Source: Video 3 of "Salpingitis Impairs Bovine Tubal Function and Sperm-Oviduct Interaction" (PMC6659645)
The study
The authors take oviducts from cows just after slaughter, grade them as healthy or as mildly, moderately or severely inflamed, and compare tissue structure, ciliary beating, particle transport and sperm behaviour.

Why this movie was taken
It is the healthy control for the particle transport measurement. A piece of ampulla was cut open lengthwise, pinned in a dish and kept at about 37.5 °C. Polystyrene dynabeads, 2.8 µm across, were added as tracers; the buffer was mixed by pipette and left for 1 min before recording. Single panel, bright-field, greyscale, no fluorescent marker, 20x water immersion objective. Fields were chosen with two oviductal folds in view and in focus; beads are tracked between the folds. No scale bar. The printed clock runs from 0 to about 9.9 s; whether it is acquisition or playback time is not stated. Many frames are repeats.

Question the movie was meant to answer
What do the beads do between the folds of a healthy ampulla, in what direction if any, and how fast?

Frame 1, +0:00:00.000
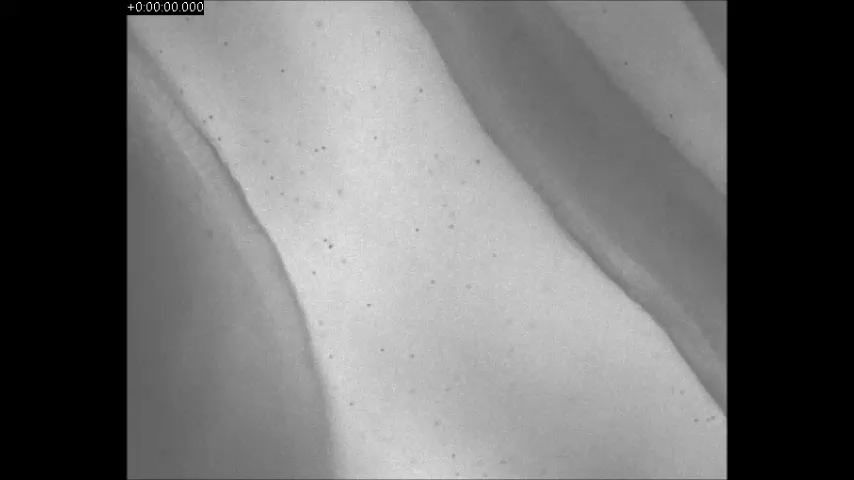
The healthy cow ampulla is lined by tall mucosal folds, whose epithelium mixes ciliated cells with secretory cells that release oviductal fluid. Known from other work, these cilia beat in coordination with an overall push toward the uterus, helping to move the cumulus-oocyte complex, and later the embryo, along with muscle contraction. With the tube cut open and pinned, bulk peristaltic pumping should be largely removed, so the passive beads mainly report the flow that cilia impose on fluid near the mucosa. The experiment asks whether that flow is directed, and how fast it is.

Here two folds border a fluid-filled groove, and a second groove with a few beads lies beyond one of them. The fold margins are smooth and continuous, and a paler strip just inside them is probably the epithelium over denser-looking stroma; individual cilia are not resolved. The beads are scattered mostly singly or in small groups, some sharp and others faint, so they sit at several depths and may feel different flow speeds. A few lie close to the epithelium, where ciliary drive should be strongest. One frame cannot show whether they are moving or attached, and residual mixing currents remain an alternative source of any drift.

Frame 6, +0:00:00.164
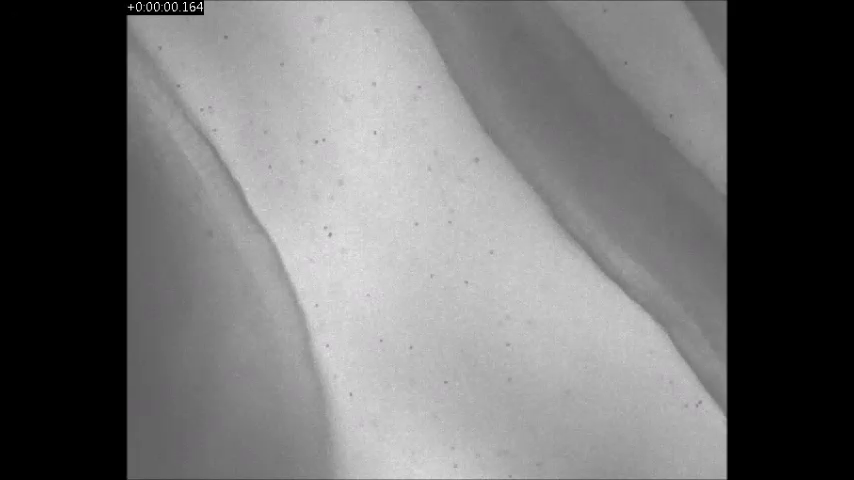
The fluid between the two folds is flowing in one direction along the groove. Nearly all the beads that can be followed shift the same way while both folds hold still, so neither tissue nor stage movement explains it. The steps are about half to several bead diameters, too large and too aligned for Brownian motion.

Speed varies across the groove. Beads beside the fold on the denser bead side, and a small cluster skimming the lower part of the opposite fold, advance about two to several times as far as beads in mid-groove. Fast flow beside the epithelium fits a carpet of beating cilia dragging fluid along, whereas a residual mixing current should slow at the wall. One bead near the upper stretch of that opposite fold barely moves, so drive is probably patchy, or that bead lies at another depth. Beads in the second groove hardly move, perhaps stuck or in still fluid. Without marked tube ends, uterine direction cannot be assigned.

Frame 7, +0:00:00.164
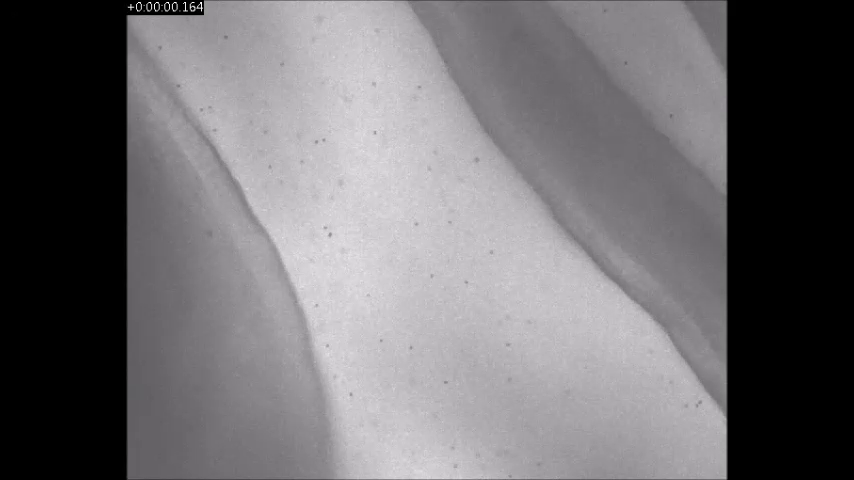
The ampulla shows no new activity here, because this is the same moment shown again: the printed clock still reads 0.164 s, and the beads and both fold margins keep their positions. The beads' stillness is therefore not a pause in the flow or in ciliary beating, and the slight difference in shade along the fold is compression, not a tissue response. Bead speeds should be worked out only between frames whose clock has advanced, since counting repeats as elapsed time would make transport look slow and stop-start. For the same reason, the nearly still beads in the second groove can be judged stuck or merely slow only once the clock moves on.

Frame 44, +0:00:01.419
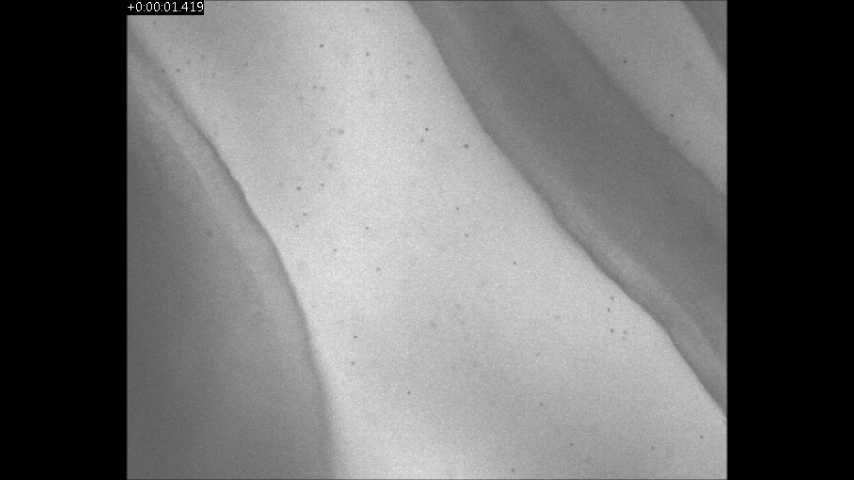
The cilia of this ampulla are probably keeping up a steady, one-way current along the groove. Over about 1.25 s on the clock, every bead I could follow advances toward the same end without pausing or reversing, while the folds hold still. A residual mixing current has not visibly died away.

Speed still depends on position. Beads nearer the bead-rich fold cover up to about 21 bead diameters, against about 12 or 13 in mid-groove, and the pair in the cluster by the lower opposite fold goes furthest, about 27. It slows to about half its speed as it drifts away from that epithelium, as expected if the wall drives the flow. The bead by the upper stretch covers only about four diameters, but steadily, so it is not stuck. Its neighbours are slow too, favouring weaker local drive over a depth effect.

One bead pair blurs while travelling, so flow probably also carries beads between depths. In the second groove, sharp beads barely move even now, so they are attached or in nearly still fluid.

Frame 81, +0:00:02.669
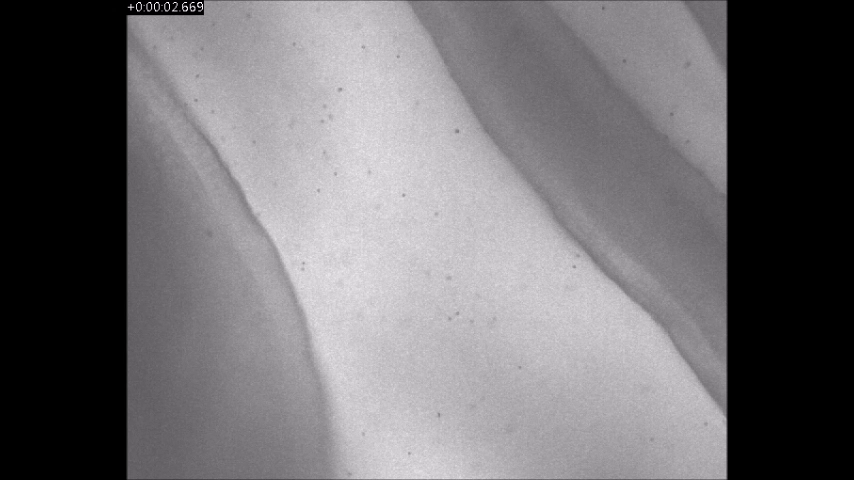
The healthy ampulla keeps up the same one-way current, and the new detail is where the epithelium probably drives it hardest. Every bead I could follow in the main groove moves on toward the same end without stopping or reversing, while a particle over the bead-rich fold stays put, ruling out tissue drift. Beads toward that fold cover roughly 18 to 21 diameters, against about 13 in mid-groove.

The leading pair of the cluster by the opposite fold now matches mid-groove, and the bead further up covers only about four diameters again. This corrects my distance explanation: the pair stays close to that epithelium yet does not regain its speed, so local ciliary drive probably weakens along the fold, perhaps through fewer or less coordinated ciliated cells, although unseen depth differences remain possible.

The clock advances in steps of about 1/12 s, matching the 12 images per second used in earlier bovine bead tracking (PMC4832340), so it is probably real time. If apparent bead width is near 2.8 µm, average speeds over this interval are very roughly 10 to 50 µm/s. Second-groove beads shift by less than one diameter.

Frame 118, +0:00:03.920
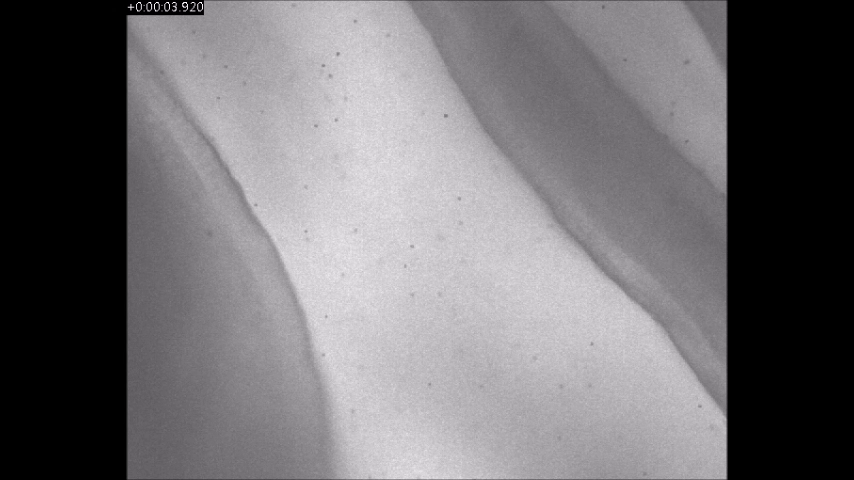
The ampulla keeps driving the same one-way current, and new beads now show that its speed depends on where along a fold the fluid lies. Close to the bead-rich fold, a bead pair starts fast along the lower bulge, then appears to slow by more than half as it passes up the fold and fades from focus. Beads farther up cover about 13 diameters, mid-groove beads about 8, and the bead by the opposite fold's upper stretch still only 4. That bead's steady pace, while others slow, argues against a mixing current dying everywhere. Uneven ciliary drive along each fold probably contributes, although groove shape and bead depth could do so too; the cilia themselves are unresolved.

Several beads sharpen or fade as they travel, supporting exchange between depths. In the second groove, beads barely shift sideways, yet one sharpens while another fades, so some may be suspended in nearly still fluid rather than attached, unless focus drifted slightly.

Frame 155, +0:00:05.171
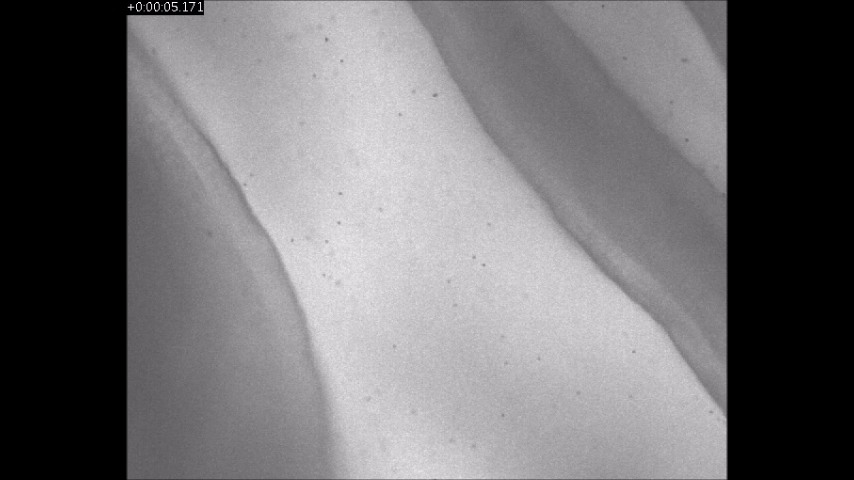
The epithelium still seems to drive a steady one-way current, and these beads show more clearly that flow on the bead-rich side falls off away from the fold. On that side a bead close to the lower bulge moves fastest, beads slightly farther out cover roughly 16 diameters over the interval, and beads well out into the groove only about 8. The outer beads keep a nearly even pace, so there is no slow surging. Earlier work on bovine ampulla measured about 17 to 20 beats per second (PMC4832340), faster than these images are taken, so pulses from single beats would be missed.

Distance from the fold is not the whole explanation. Two beads hugging the same fold above the bulge travel at about two-thirds of the bulge bead's speed. Along the opposite fold, two beads entering low down cover about 27 to 29 diameters, the farthest I measured in this interval, slowing as they go, while the upper one covers only about 4 to 6. Uneven ciliary drive probably contributes, although bead depth and groove shape could too. Second-groove beads creep less than one diameter, so that fluid remains nearly still.

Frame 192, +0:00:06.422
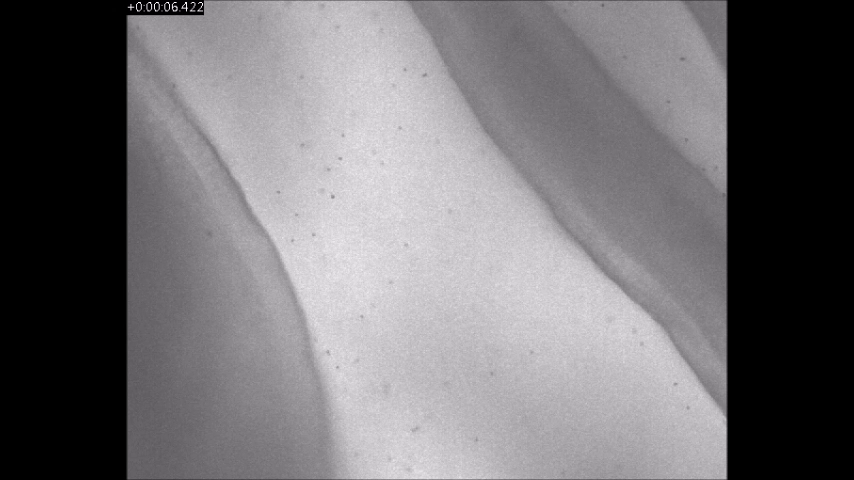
The epithelium probably keeps drawing fluid along the groove in the same direction, with beads following the earlier lanes while both folds stay still. A bead leaving the lower bulge of the bead-rich fold covers about 20 diameters but slows by roughly a third as that fold curves away from its path, as expected if drive weakens with distance from the epithelium. It also sharpens, so a change in depth may contribute.

Speed does not simply peak at the wall, which qualifies my earlier ranking: a bead skimming the lower part of this fold travels about a fifth slower than one slightly farther out. Local ciliary patchiness, the fold's slope or bead depth could explain this.

Beside the opposite fold, a newly arrived bead appears to start fast low down and slow farther up, repeating the cluster's pattern, while the upper pair advances only about five diameters. This suggests a persistent regional difference in flow. The second groove remains nearly still.

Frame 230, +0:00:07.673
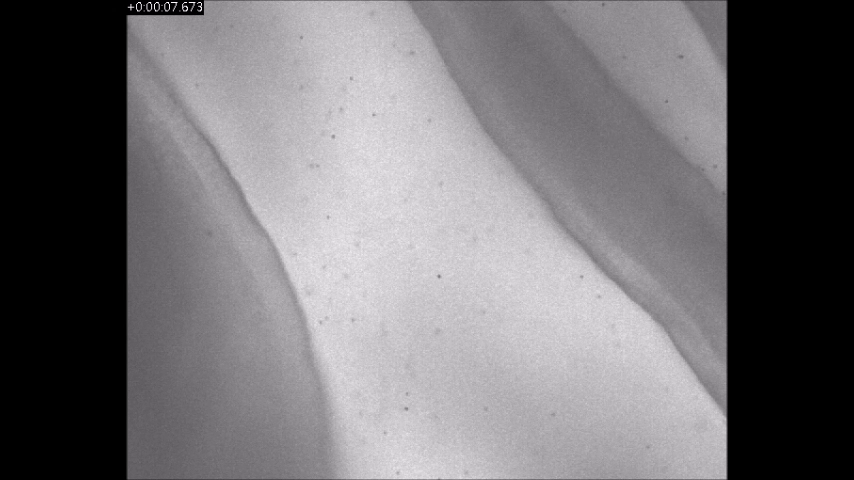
The epithelium probably keeps driving the same one-way current, since beads newly arriving along each fold repeat the speeds of earlier ones while the folds stay still. Along the opposite fold, two low beads cover about 22 to 25 diameters, beads higher up about 13 to 17, and the uppermost pair only 5 or 6. This stepwise fall fits a lasting regional difference, probably in ciliary drive, groove depth or both. Beads leaving the bead-rich fold's bulge still outpace mid-groove beads, roughly 20 diameters against 11 to 13.

In mid-groove, one bead sharpens and fades again as it travels, while another ahead of it on nearly the same path sharpens and stays sharp. I earlier credited such focus changes mainly to flow, but magnetic beads this size are denser than buffer and should sink a few µm per second, so settling could explain many of them, including those in the nearly still second groove. No bead I could follow runs backward, so any return flow must lie out of view.

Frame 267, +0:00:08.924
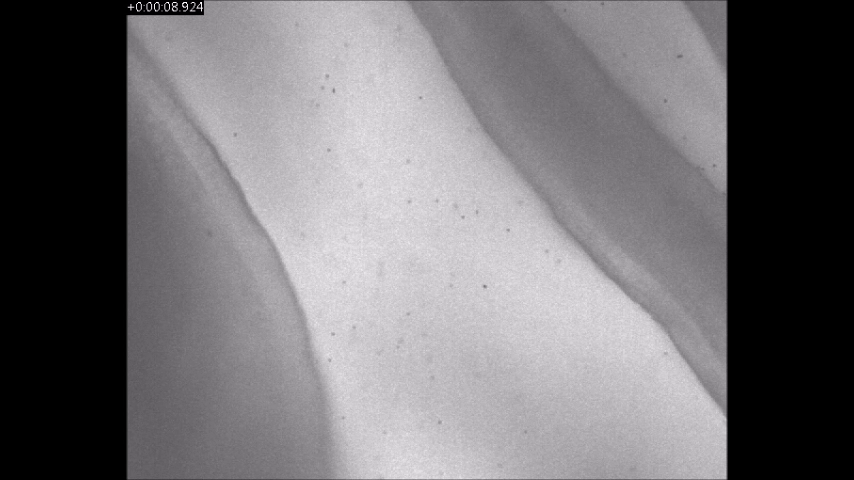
The ampulla's epithelium probably keeps shearing the fluid along the same one-way path, and this interval gives the clearest speed profile outward from the bead-rich fold. During the last 0.6 s, a bead skimming that fold above its bulge moves about 11 diameters. One farther out at a similar level moves about 8, and beads toward mid-groove about 5 or 6, as expected if cilia drag the fluid and their pull fades with distance.

This weakens my earlier suggestion that patchy drive explains slower beads above the bulge, because this bead is fast there; depth may matter more. Along the opposite fold, beads still slow upward, from about 14 diameters over the whole interval to about 6, so that regional difference persists.

One dark mid-groove bead fades within about 0.4 s while another sharpens, which sinking through focus or vertical flow could explain. Second-groove beads still shift less than one diameter, and no bead I could follow reverses.

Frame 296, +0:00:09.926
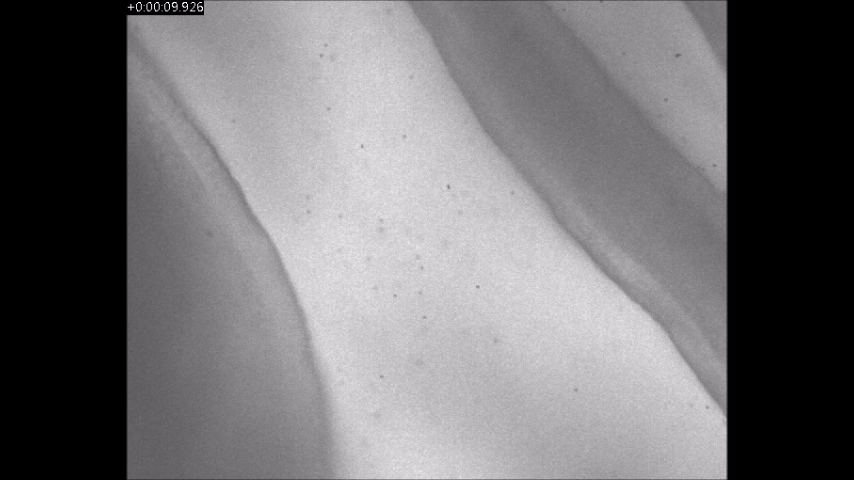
The ampulla's epithelium probably sustains the same one-way drag to the end of the record. Beside the bead-rich fold, above its bulge, a bead covers about 10 diameters in 0.4 s while one farther out covers 6 or 7. Over the full second the outer bead travels about 16 diameters, slowing gradually, against 5 or 6 for beads well out in the groove. With the earlier clock and size assumptions, the fastest lane briefly reaches roughly 70 µm/s, above the averages I gave for a whole interval.

Farther up that same fold, a bead near the epithelium advances only 3 or 4 diameters while one farther out covers about 10. I discounted uneven drive too readily last time, although depth remains an alternative.

In a mid-groove trio travelling together, one bead sharpens as two fade, as expected if beads at different heights sink through focus. The second groove stays nearly still, and uterine direction remains unassigned.

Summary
In the healthy ampulla, ciliated cells on the mucosal folds probably drag fluid along the groove between them. The cilia are unresolved, so the beads are the evidence. From 0.164 to 9.926 s, every main-groove bead I could follow moves toward the same end, while the folds and a particle over one fold stay still. At any given place the speed shows no steady decline over the record, unlike a mixing current dying away. Speed depends on place. In the lower groove it is high near both folds and lowest between them, as wall-driven flow predicts; beads near the bulge of the bead-rich fold outpace mid-groove beads (about 18 to 21 against 13 diameters between 1.419 and 2.669 s). Along the opposite fold, beads start fast and slow farther up, and later beads repeat this through 8.924 s. Speed does not simply peak at the wall: beside the bead-rich fold's bulge it is highest several bead diameters off the visible edge. Local ciliary drive, groove shape and bead depth may all contribute. No pauses or reversals appear, but 12 images per second are too few to show pulses from single beats. Second-groove beads move far less. Beads change focus throughout, probably by sinking, vertical flow or both.

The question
The beads travel one way along the groove between the folds, following its course in lanes of different speed. Direction within the field is answered clearly: comparing 0.000 with 0.164 s first shows it, and 1.419 to 9.926 s confirm that it lasts. Speed is answered partly: typically near 30 µm/s, ranging from roughly 7 µm/s by the upper opposite fold to about 80 µm/s, briefly, low on that fold, if apparent bead width is near 2.8 µm. The clock's 1/12 s steps match earlier bovine recordings, so it is probably real time. There is no scale bar, and blur could bias the estimate; that earlier work reported a mean of 127 µm/s in control ampullae, with transport toward the uterus (PMC4832340). Whether flow here runs toward the uterus is not answered, because the tube ends are unmarked. Ciliary drive is the best explanation, but no cilia-arrested control excludes other currents. In the same paper's severe-inflammation film, the fastest beads I could follow move only about half as fast as the fast lanes here, on bent and less aligned paths, which fits impaired ciliary drive but does not isolate it.

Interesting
First, flow slows repeatedly along the opposite fold, even for beads at similar distances from it, which could mean regional differences in ciliated-cell density or coordination. I am confident of the pattern, less so of the cause. Depth-resolved tracking, high-speed imaging of beating and later staining for acetylated tubulin on the same fold would test it.

Second, neighbouring grooves carry very different flow. Comparing 0.000 with 9.926 s, second-groove beads creep about two to five diameters, mostly in the main-groove direction, so those beads are probably suspended rather than attached. Weak drive, a shallow groove or greater distance from cilia could explain this; I am fairly sure of the creep. Mapping flow at several depths in both grooves would help.

Third, more beads are visible in the second groove by 7.673 s, perhaps because slow flow lets sinking beads collect. This is tentative, since focus alone could explain it and compression hides faint beads in the first moments. Neutrally buoyant beads and focal stacks would separate settling from transport.

